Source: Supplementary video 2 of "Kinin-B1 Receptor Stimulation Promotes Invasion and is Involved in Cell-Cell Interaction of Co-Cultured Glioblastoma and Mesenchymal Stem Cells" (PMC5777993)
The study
The authors grow human glioblastoma cell lines (U87, U373) together with human mesenchymal stem cells (MSC) from bone marrow or adipose tissue, in monolayers and spheroids, and test how the two cell types affect each other and whether the kinin B1 receptor is involved.

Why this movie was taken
It appears to be the live imaging of direct contact between the two cell types in a flat co-culture. The caption gives no details; from the colours it is most likely U87 cells expressing dsRed (red, fills the cell) with bone-marrow MSC pre-loaded with the membrane dye DiO (green). A blue signal is also present; the paper does not say what it is. No drug treatment is indicated. The methods describe wide-field time-lapse after 48 h of co-culture, one image every 7 min for 5 h; whether this exact timing applies to these 50 frames is unsure. No clock or scale bar is visible.

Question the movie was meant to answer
How do the tumour cells and MSC behave towards each other when in contact, and does any material or label pass between them?

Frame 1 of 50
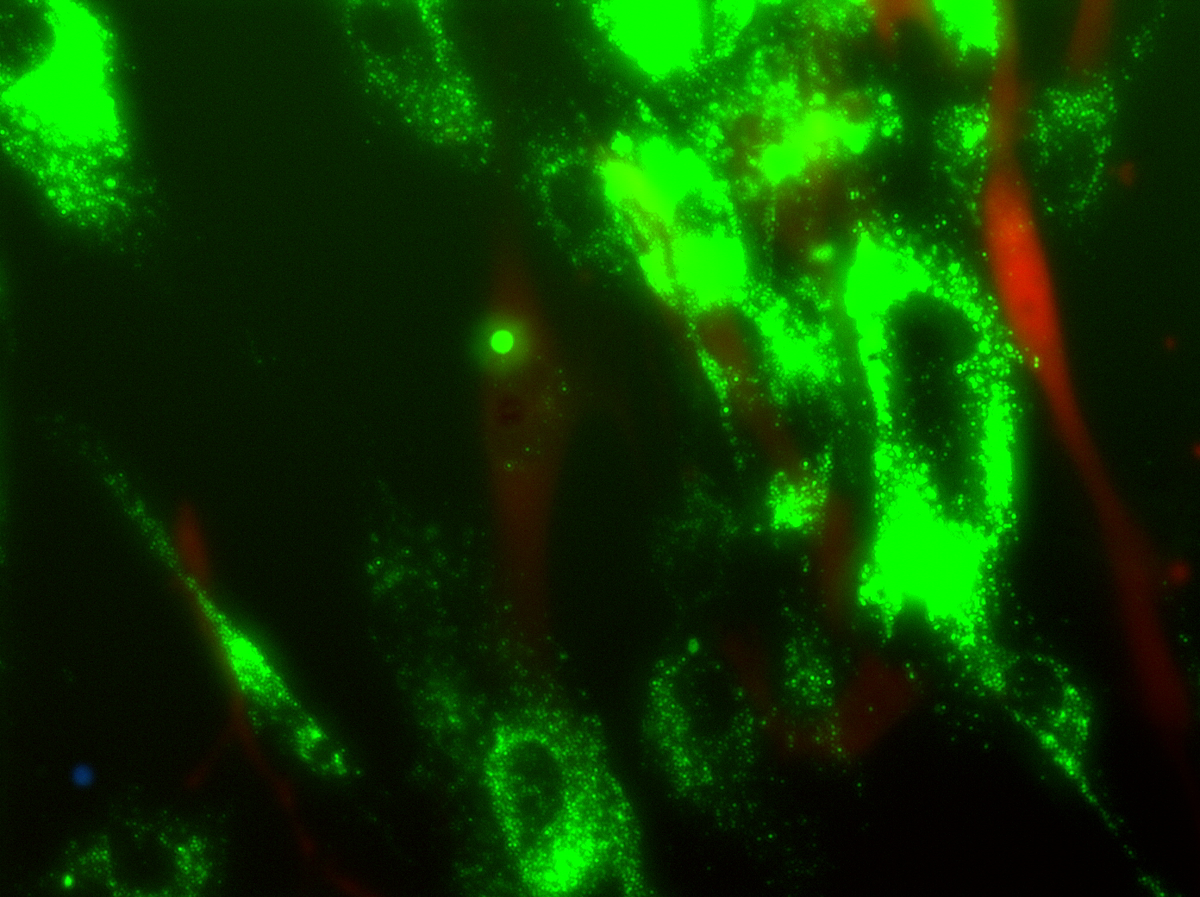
This is a mixed culture in which glioblastoma cells and mesenchymal stem cells (MSC) share one surface and can exchange signals by secretion, vesicles or direct contact. The tumour cells, probably U87, make dsRed, a soluble protein that fills the cell. DiO is a lipid dye that inserts into MSC membranes, and endocytosis then carries it inward. Here it already sits mostly in vesicles, probably endosomes and lysosomes, packed around dark, dye-free nuclei.

The MSC are broad and flattened or drawn into spindles, and their dye load ranges from saturating to sparse puncta, which could reflect uneven uptake or dilution by division. The tumour cells are elongated, with long tapering processes, and their dsRed levels vary widely. One strongly expressing cell runs along the flank of a heavily loaded MSC, with DiO puncta at their shared border; another follows a slender MSC.

The experiment asks whether such contacts guide movement or pass material. A few DiO puncta already overlie a dim tumour cell near the centre, perhaps taken up earlier, but in wide-field they could lie above or below it. Puncta that travel with a tumour cell would support uptake; soluble dsRed appearing in an MSC would suggest cytoplasmic exchange or fusion. The isolated blue-channel spot is unidentified.

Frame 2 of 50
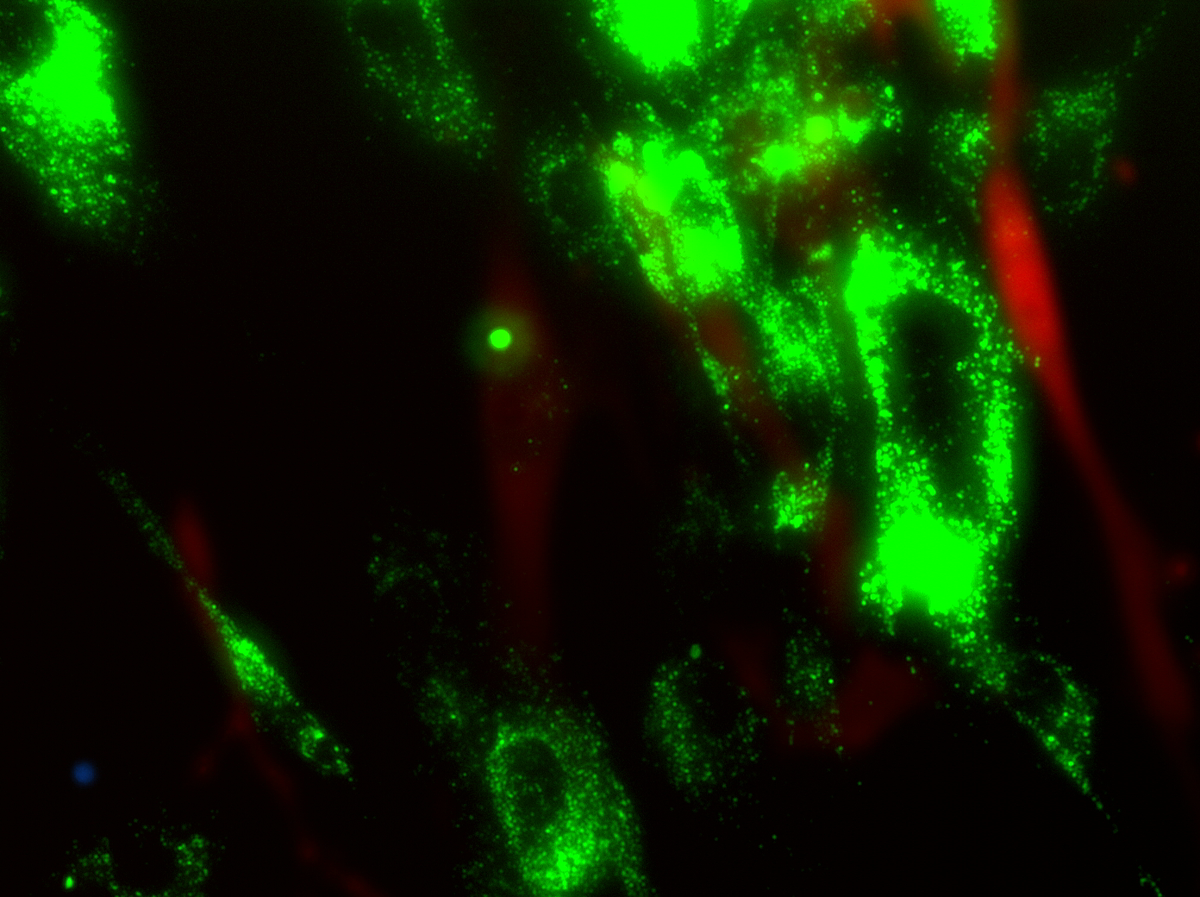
Over one interval, the two cell types hold their positions and contacts. The strongly dsRed-positive tumour cell keeps its spindle shape against the loaded MSC, which suggests a stable adhesion, or at least movement that is slow on this timescale. Within the MSC, the DiO vesicles rearrange slightly around the nuclei while the overall perinuclear pattern persists, as expected if endosomes and lysosomes shuffle locally, probably along microtubules.

DiO dims in nearly every MSC together, and the background falls too. That points to bleaching or a changed exposure rather than dye leaving the cells, and it lets individual vesicles be resolved where signal had been saturated.

The paired puncta at the tumour-MSC border remain in place, and a few faint ones lie over the tumour cell body in both frames. They could be internalised MSC membrane or material resting on the surface; with the tumour cell nearly still, co-movement cannot yet be tested. No new transfer of DiO or dsRed is evident.

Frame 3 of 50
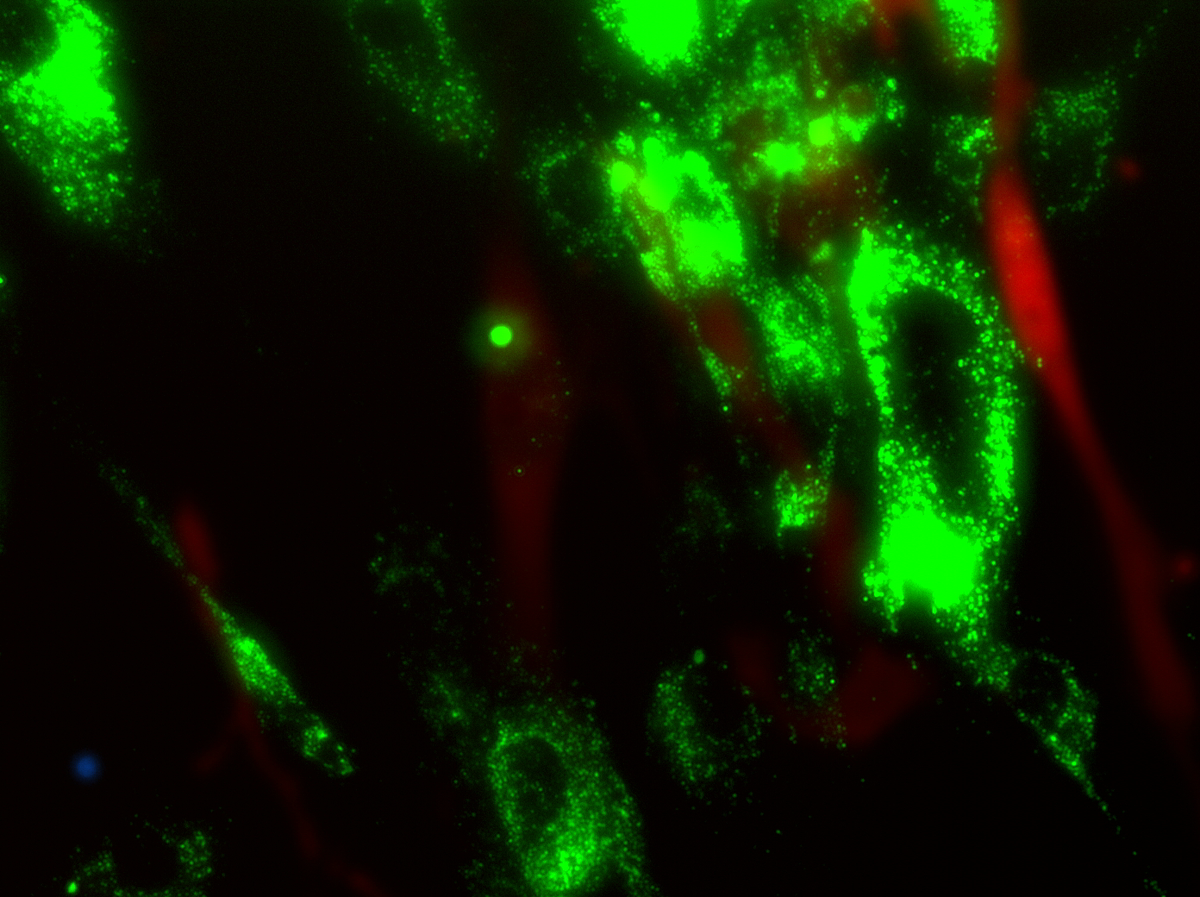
Vesicle traffic inside the MSC is still the main activity, while the cells themselves barely move. In the large loaded MSC, individual DiO vesicles shift around the nucleus and along its flank, but the dense clusters at both ends of the nucleus persist. This fits short back-and-forth movements of endosomes and lysosomes, probably driven by opposing microtubule motors, without a net change in the cell's organisation.

The strongly dsRed-positive tumour cell keeps its position and shape beside this MSC. The paired DiO puncta stay at its edge, and the faint puncta over its body remain, so they are at least not drifting freely, though attachment to the surface and uptake look the same here. The puncta over the dim central tumour cell also stay close to their earlier places.

In the crowded upper group, small puncta over a tumour cell are slightly clearer, but a small focus shift could explain that. Transfer is not yet shown in either direction.

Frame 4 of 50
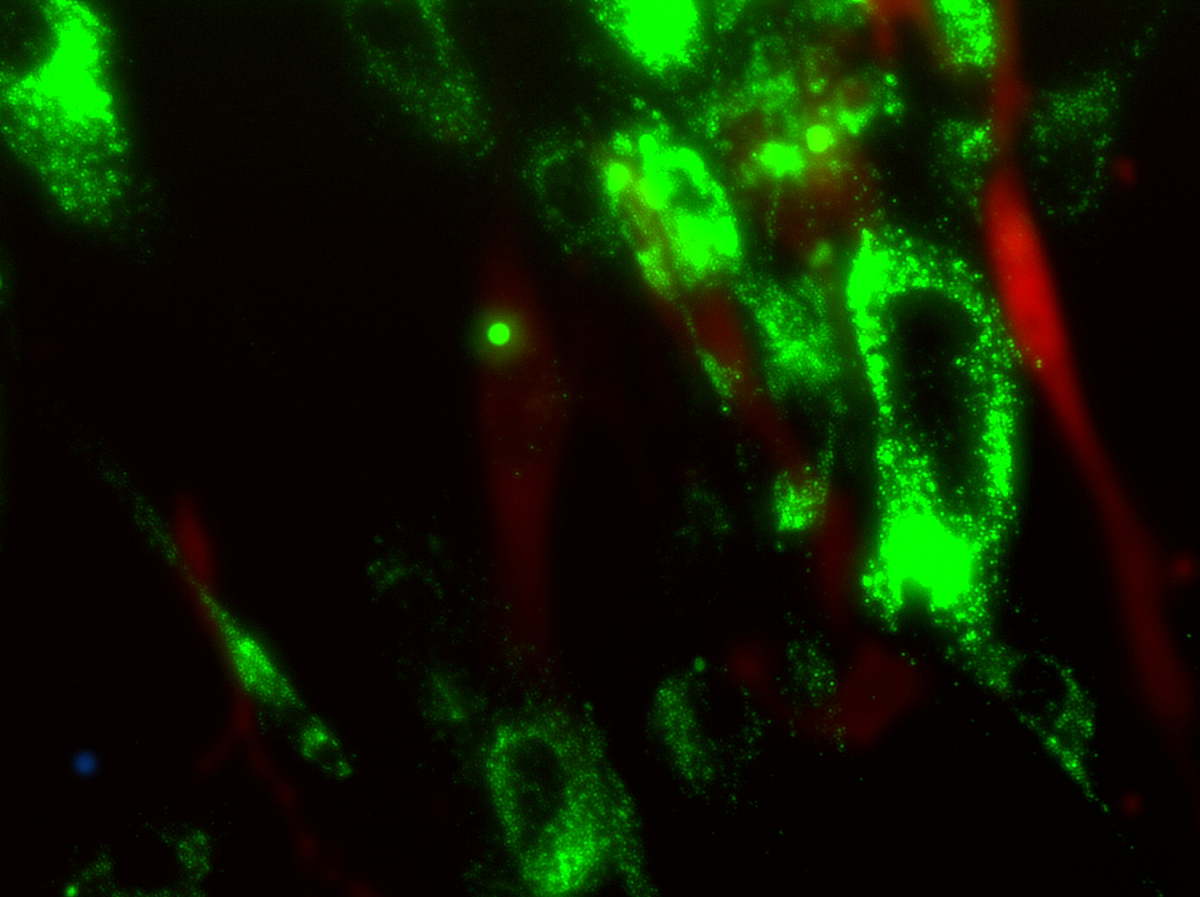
The culture stays settled, and the apparent change inside the MSC is mostly a softer focus, because vesicles blur in every MSC at once. In the crowded upper group, the heavily loaded MSC keeps the DiO arc it already had beside its dark, probably nuclear, gap; the blur fuses its vesicles further, so this is not vesicles gathering.

The real movement is next to it. A bright round DiO body lying over dsRed signal shifts a short distance while the neighbouring DiO cluster stays put. It could be a large vesicle cluster or a piece of a cell, carried by or resting on tumour cytoplasm; overlap alone does not place it inside.

Elsewhere, the large MSC keeps its two dense vesicle clusters, and the strongly dsRed-positive tumour cell keeps its spindle shape and the paired puncta at its edge. That persistence favours puncta bound to or held by the tumour cell over floating material, but uptake remains unproven. No MSC clearly gains dsRed.

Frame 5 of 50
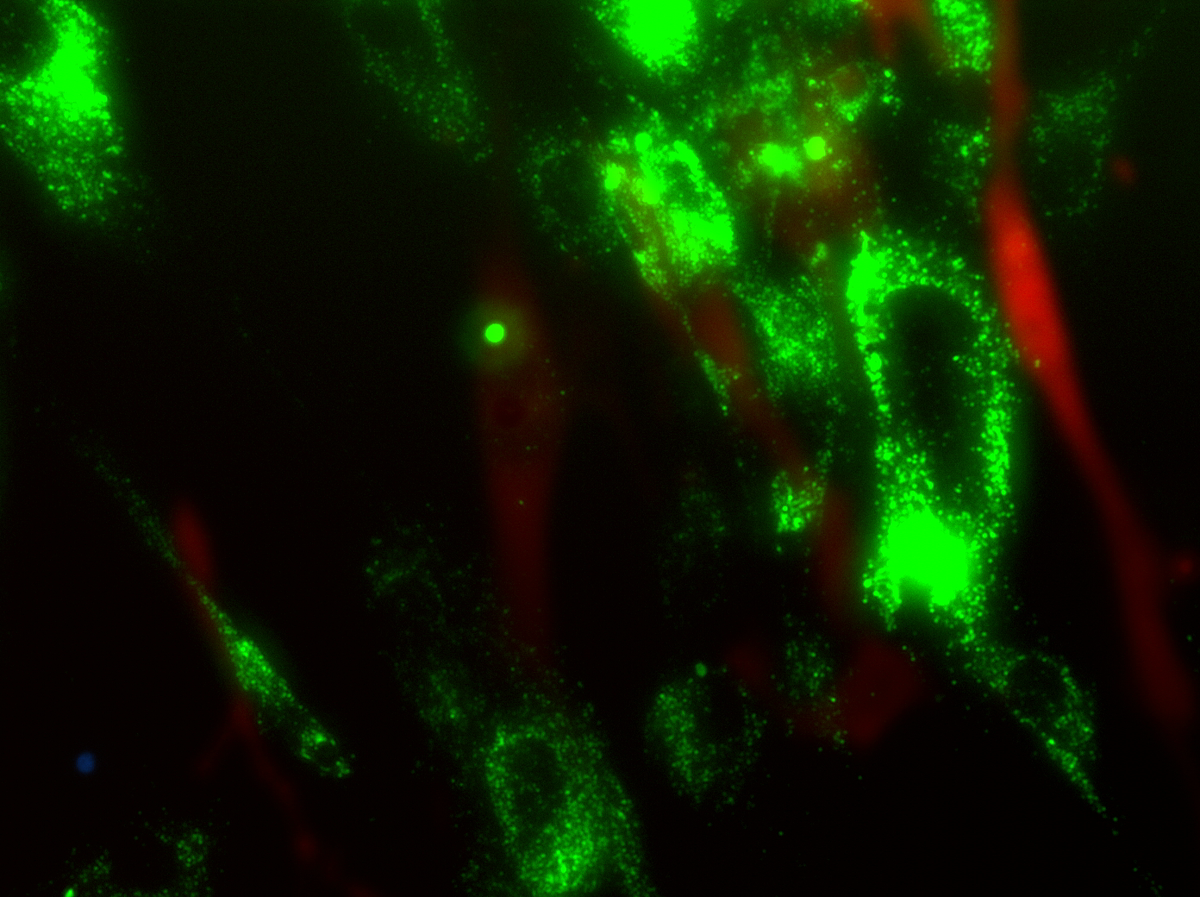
The focal plane returns toward the thinly spread cell layer, so most of this interval's change is optical and the cells' organisation is largely unchanged. Vesicles sharpen across several MSC at once, and the upper MSC's perinuclear arc becomes granular again.

The intense round DiO body over the dim central tumour cell gains a wider halo as the adherent cells sharpen, so it probably lies somewhat above them: on the cell, or in its thicker part beside the nucleus, which shows as a broad dsRed-poor oval. It could be debris, a cell fragment or an internalised body, and position alone does not show uptake. The small dark disc over this oval is a fixed shadow in the optics, at the same place in the companion movie, and not a vacuole.

In the crowded upper group, DiO puncta ring a small, round dsRed-containing body more completely than before. An MSC could have engulfed tumour material, but a tumour bleb lying among MSC vesicles would look similar. The strongly dsRed-positive cell holds its place beside the large MSC, with no clear new transfer.

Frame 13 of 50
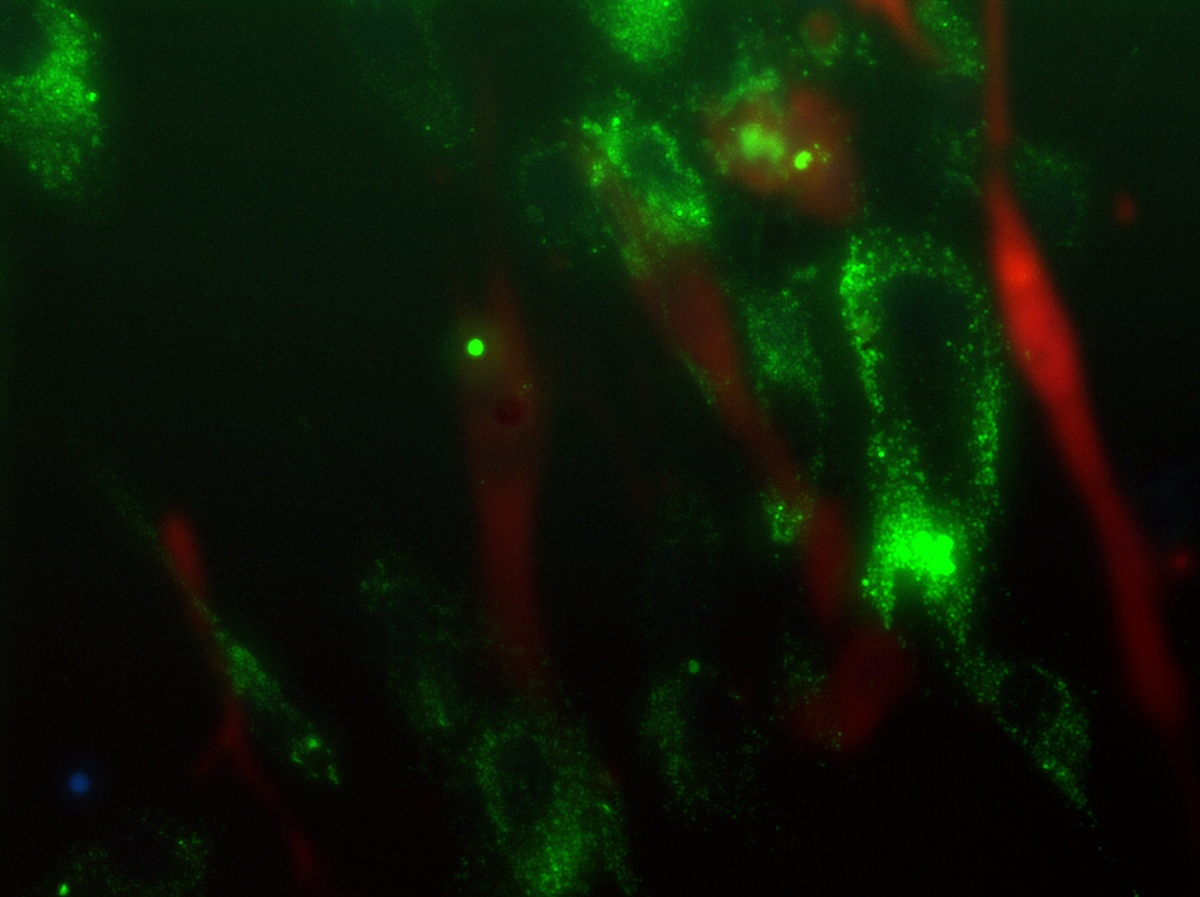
The most active tumour material is the dsRed-positive mass in the crowded upper group. Its dim, irregular outline draws in to a compact, two-lobed shape and brightens as it shrinks, as expected if the same cytoplasm contracts into a thicker body. Faint blue-channel ovals, probably stained nuclei, now appear in both cell types; the mass holds about three, so it is more likely a cluster than one cell. The DiO bodies on it move relative to one another, so they are not one rigid deposit. They could be engulfed MSC membrane or material on top.

The tumour cell below the middle one has withdrawn a curved arm that partly encircled the DiO puncta of a small MSC, so that contact has shortened.

The central tumour cell shifts sideways, and its intense DiO body shifts with it, holding its place in the cell near the nucleus. That supports attachment or uptake over loose debris.

The large MSC keeps its perinuclear vesicle pattern as DiO fades across the culture, consistent with bleaching. The paired puncta on the strongly dsRed-positive cell are now hard to resolve, and no MSC clearly gains diffuse dsRed.

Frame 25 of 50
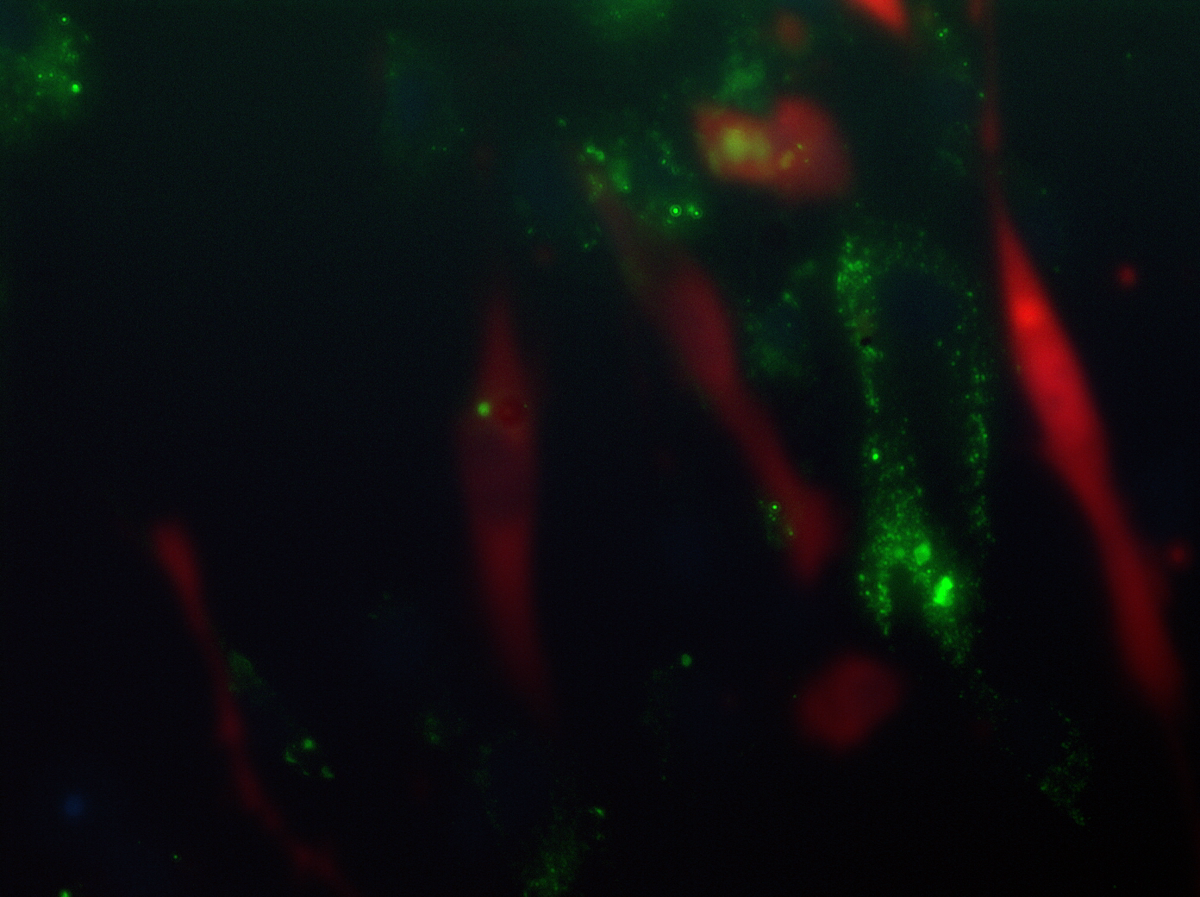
The tumour cells are remodelling their contacts with one another. The middle cell has drawn its lower end into a blunt bulb, and the neighbour below has become a compact body, so two dsRed outlines that nearly met now stand apart. Both probably pulled in processes as adhesions released; rounding for division or from light stress is also possible. A stained nucleus beside this gap, where DiO puncta lay earlier, probably belongs to a small MSC, so the space is not empty.

The intense DiO body moves down the central tumour cell together with the nucleus, staying near the nucleus's upper margin. Travelling with the cell's interior fits an internalised perinuclear body, though a firmly attached surface body would do the same. In the compact upper mass, DiO clusters persist within the outline over its stained nuclei, supporting lasting association but not proving uptake.

The blue-channel ovals have strengthened gradually in tumour cells and MSC alike, as a nuclear stain building up would do. In the large MSC, the oval fills only the upper dye-free area, so that gap is not all nucleus. DiO fades while dsRed persists, which fits dye bleaching, and no MSC clearly gains dsRed.

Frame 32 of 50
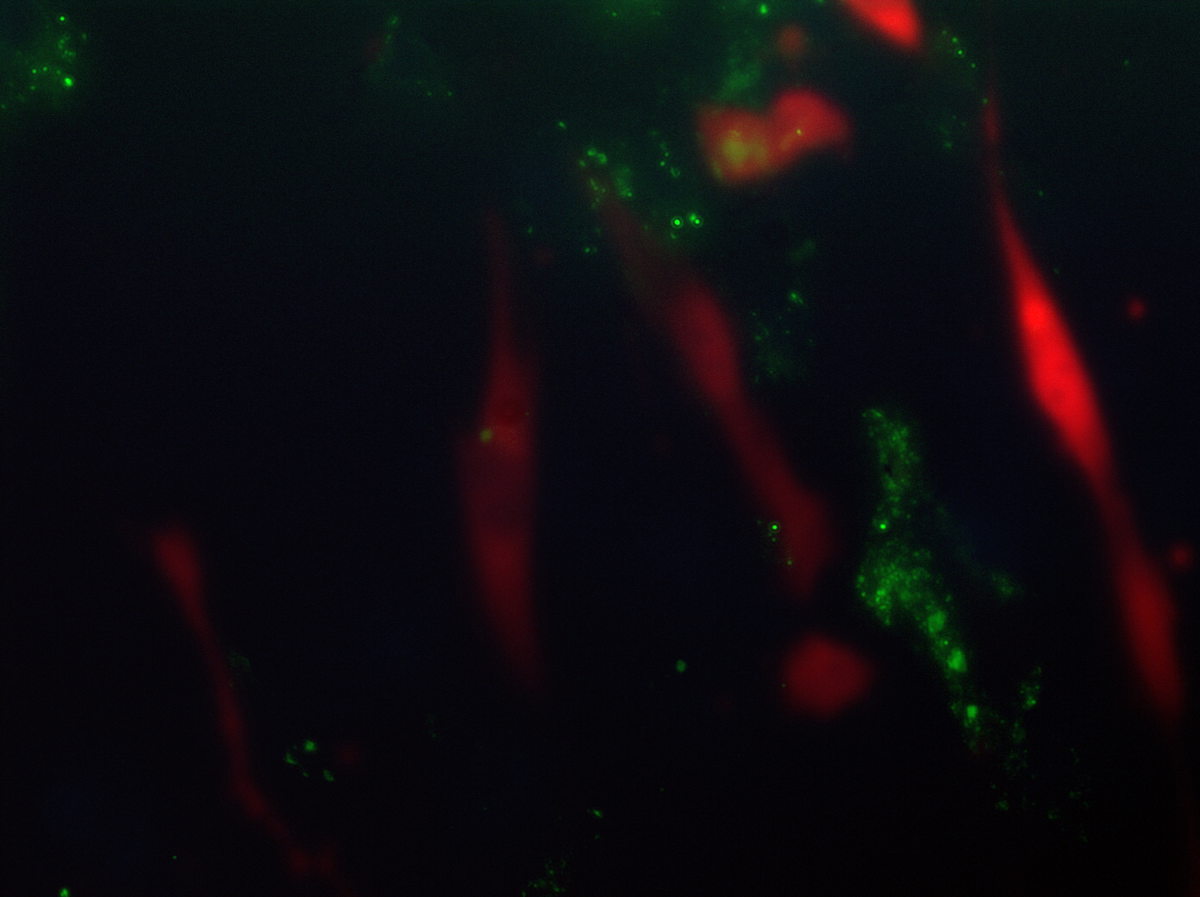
The large MSC has abruptly let go at its upper end and pulled its body downward. Its nucleus, almost fixed until a slight dip at frame 30, jumps about two of its own lengths by frame 31 and a little further by frame 32. The DiO vesicles and far flank go with it, the nucleus is left narrower and tilted, and the lower dense clusters string out. This fits stored actomyosin tension recoiling when adhesions fail, as in rear release during migration. Light-induced contraction is an alternative.

The strongly dsRed-positive tumour cell was not dragged along; its nucleus moved only slightly sideways, which weakens my frame 2 suggestion of a stable adhesion between them. The compact tumour cell near the MSC's lower end begins to round up at the same time, but a mechanical link is not shown. No clear DiO trail remains behind the MSC.

The nuclear stain has kept building in both cell types; it blurs in frame 32 only because that plane is out of focus. The central cell's DiO body still travels with the nucleus, close to its upper margin. In the upper mass, most DiO overlies one lobe, with smaller puncta between the other two nuclei. Uptake remains unproven, and no MSC clearly gains dsRed.

